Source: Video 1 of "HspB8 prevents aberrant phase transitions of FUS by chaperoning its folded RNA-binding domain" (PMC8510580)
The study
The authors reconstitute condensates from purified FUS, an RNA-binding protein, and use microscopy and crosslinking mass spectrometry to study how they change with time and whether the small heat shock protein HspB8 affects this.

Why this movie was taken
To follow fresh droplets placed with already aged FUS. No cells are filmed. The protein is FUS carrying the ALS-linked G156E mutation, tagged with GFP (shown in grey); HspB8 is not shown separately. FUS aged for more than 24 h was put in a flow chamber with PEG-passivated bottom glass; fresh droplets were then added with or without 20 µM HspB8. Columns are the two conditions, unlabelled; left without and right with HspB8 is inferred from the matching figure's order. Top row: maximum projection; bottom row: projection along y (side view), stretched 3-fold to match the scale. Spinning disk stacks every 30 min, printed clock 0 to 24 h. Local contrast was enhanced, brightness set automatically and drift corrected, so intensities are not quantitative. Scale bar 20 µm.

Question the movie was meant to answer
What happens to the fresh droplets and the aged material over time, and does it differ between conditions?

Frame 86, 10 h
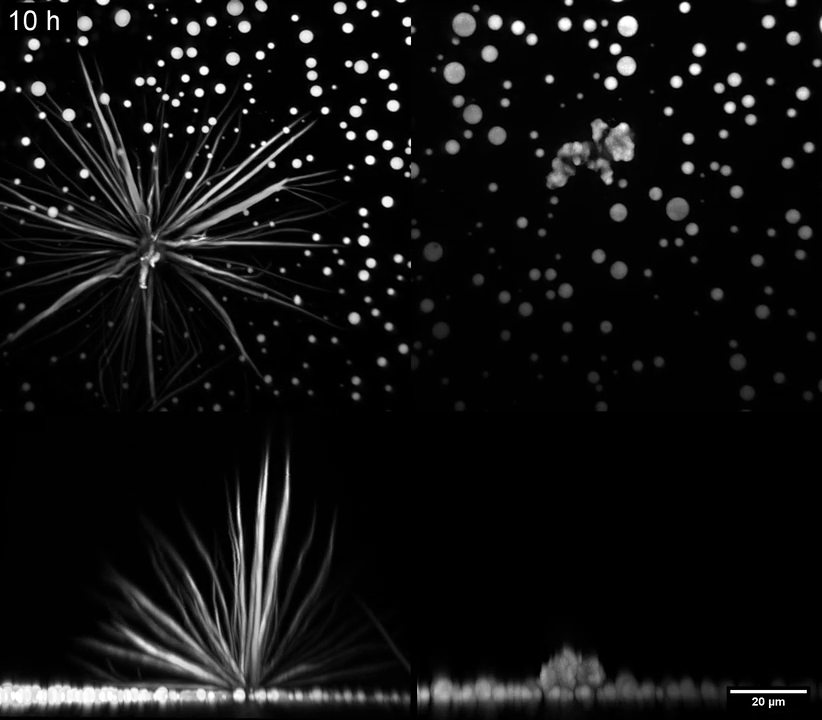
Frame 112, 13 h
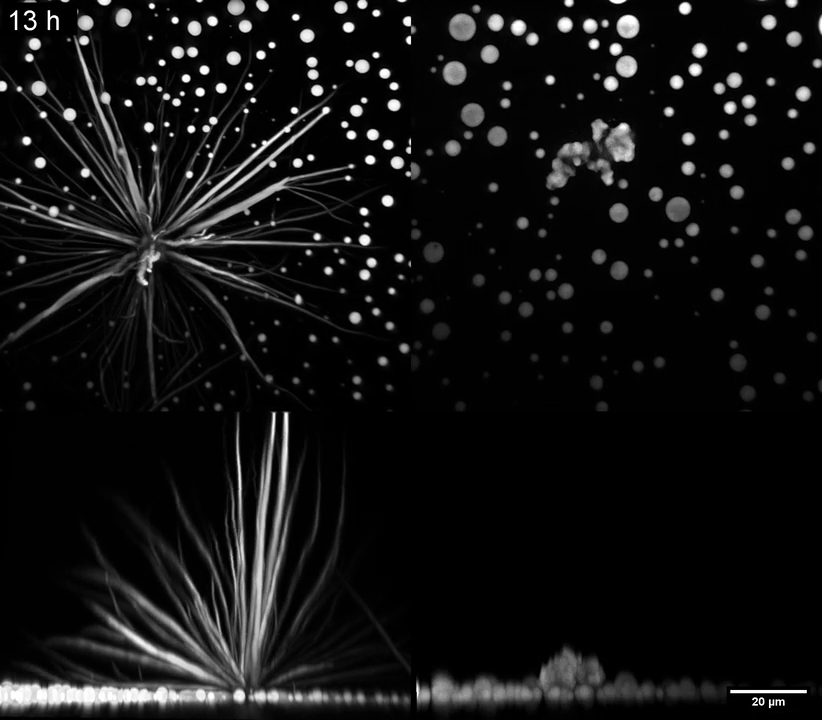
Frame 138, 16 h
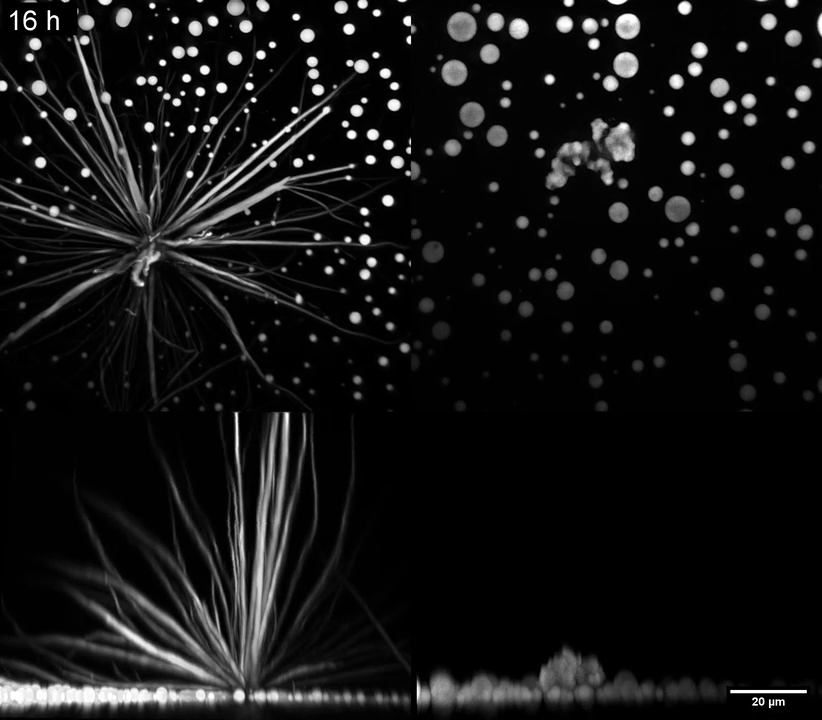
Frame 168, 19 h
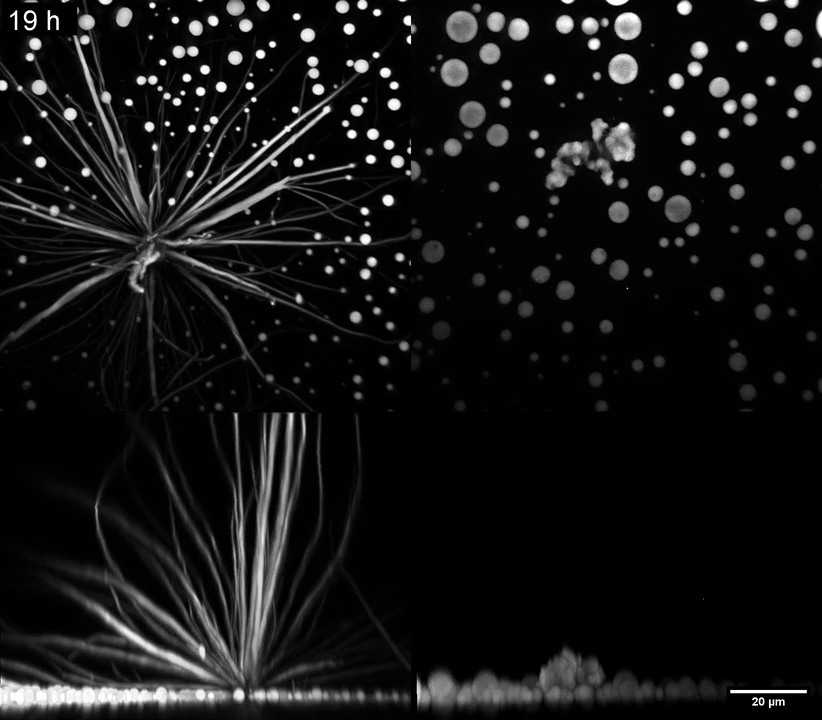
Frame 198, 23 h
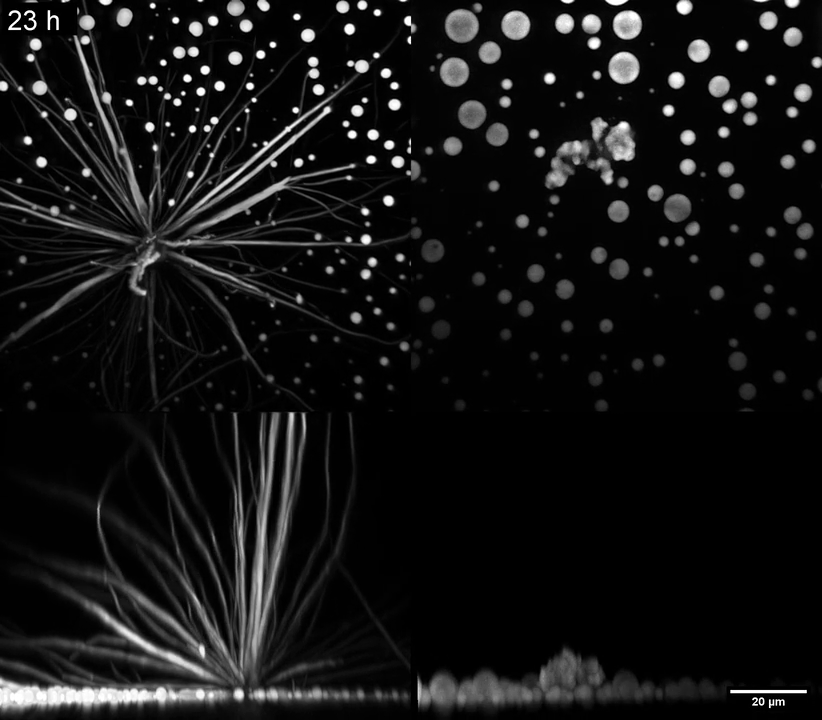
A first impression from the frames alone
A fibre arm pauses at a droplet, then a thinner fibre continues from the droplet's far side. Seen: the arm tip reaches a surface droplet at about 8 h and seems to stay there through about 10 h. From about 11 to 12 h a thin line continues beyond the droplet at a slightly shallower angle and extends to the field edge, while the droplet stays round. The notes recorded the stop but not the continuation, and state that no droplet sprouted fibres. Inference: the tip may have grown around, over or through the droplet. Alternatively, contact may have seeded the droplet, which then put out a fibre after a lag of hours. The second option would be the movie's only hint of direct droplet conversion. Projection overlap at different heights is the main alternative.

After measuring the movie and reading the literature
Fibre passes a droplet without a detectable pause
In the one arm examined, a growing protein fibre that seemed to stop at a droplet and restart hours later from its far side reappears when its earlier growth predicts, so no pause or droplet-made fibre is needed.

Two decisive tests cannot be run here: single z-slices, to see whether the arm touches the droplet, and a second colour, to see where the far segment's protein comes from. What follows concerns one arm at one droplet.

Without HspB8 the aged FUS seed grows a starburst through a field of surface droplets. One arm, running to the lower right, reaches a round droplet, and later a fainter line lies on its far side at a shallower angle. The first reader asked whether the droplet had been seeded and had sprouted its own fibre after hours of delay. That would matter, because it is debated whether fibres come out of droplets or grow beside them from dissolved protein.

The geometry is seen; the delay is not. The tip advances at 3.5-4.1 µm per hour, then is hidden by the droplet and a small neighbour. Earlier growth predicts the times at which it should be visible again, and 3 of 3 checkpoints fall within the predicted ranges at each of five thresholds. A pause under about an hour would escape this test. The test can detect lateness: the rightward arm is more than three hours late past two other droplets, for reasons untested.

Some measurements do not suit a simple steady tip. The first half-hour beyond the droplet is about twice as fast as before, the line is dimmer, and the other two arms measured slow down whereas this one does not. A separate fibre joining in projection could explain that, and I give it about 10%.

The droplet behaves like a bystander: it stays round, and its change in area and brightness lies within the range of 11 other droplets. Display contrast is not quantitative, so only the comparison counts.

Height is inferred. The side view's axis is the top view's y. No ridge is resolved just above the droplet layer near this position, and the best-matching ridge lies about 13 µm up, but two fibres overlap there and the bright layer could mask a fibre within it. A second fibre seems to meet a droplet in the top view, yet its front matches a side-view line at 6 of 6 unobstructed positions, and that line rises to about 31 µm above the surface. Projection can therefore imitate contact.

The paper plots only total areas for this experiment; the aging figures show still time points. The nearest work opened, a preprint on fibrils growing in the dilute phase fed by droplets, fits an arm passing an intact droplet. Deflection on contact is the only new reading left, and it is untested.

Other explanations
1. The far line is a separate fibre that joins in projection, or one that drifts into view (about 10%). For: the fast first half-hour, dimmer line and new angle. Against: it lengthens outward from D2 in time order and joins the arm's path.

2. The arm touches and is deflected around the droplet without a long pause (about 10%, overlapping the main explanation because growth would still be steady). For: the bend is at the droplet and the path skirts its lower edge. Against: no ridge just above the layer, though a fibre inside the bright layer would be masked.

3. Contact seeds the droplet, which sprouts a second fibre after hours (about 3%). For: thinner line, new angle. Against: no lag beyond steady growth, droplet like its neighbours. A sprout that happened to be on time is not strictly excluded.

4. A pause under about 1 h, or a pause then faster growth (about 7%). For: far-side fit 21 px/h against 13-15. Against: nothing late at any checkpoint; the tip is hidden, not seen to stall.

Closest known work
Nearest, opened in passages: PMC13684751 (preprint). Fibrils grow in the dilute phase, fed by efflux from condensates. Same: fits an arm growing past an intact droplet. Different: multi-component condensates and low-complexity-domain clients. Nothing is left as new beyond one unproven case of deflection at a droplet.

PMC10533390 (opened, passages): hnRNPA1 droplets form a rim and star-shaped aggregates; fibrils recruit monomer from the dilute phase or from dissolving droplets. Different: fibres start at droplet surfaces.

PMC11288893 (opened, passages): FUS droplets form a solid beta-sheet shell, with fibrils after months. Different: no fibre meeting a droplet.

PMC8510580 (source, opened): same movie, total areas only.

PMC8109789 and PMC9881004: search results only, not opened. No paper on a growing fibril crossing a droplet was found in 5 searches.

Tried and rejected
Pause from kymograph: not supported once occlusion and threshold were handled. Droplet consumption as a seeding sign: D2 lies within 11 others. Control crossings of droplets by two other arms, 4 tested: 1 on time (rightward arm, first droplet, within 0.4 h), 2 late by 0.4-1.4 h (east-south-east arm), 1 late by more than 3 h (rightward arm, two droplets), a check. I earlier called these arms steady; they slow, and whether droplets cause it is untested. New signal in the layer shoulder at y=370, 387 and 403: flat, but a fibre inside the layer would be masked. A rise near row 668 at y=387 was set aside as a neighbouring ridge with layer drift of 1-2 rows. Ridge matching by timing: southern arm to about 1 h, lower-right arm ambiguous. Some ridge windows caught crossing lines and gave false early times. Projection type of the side view (maximum or mean) not determined.

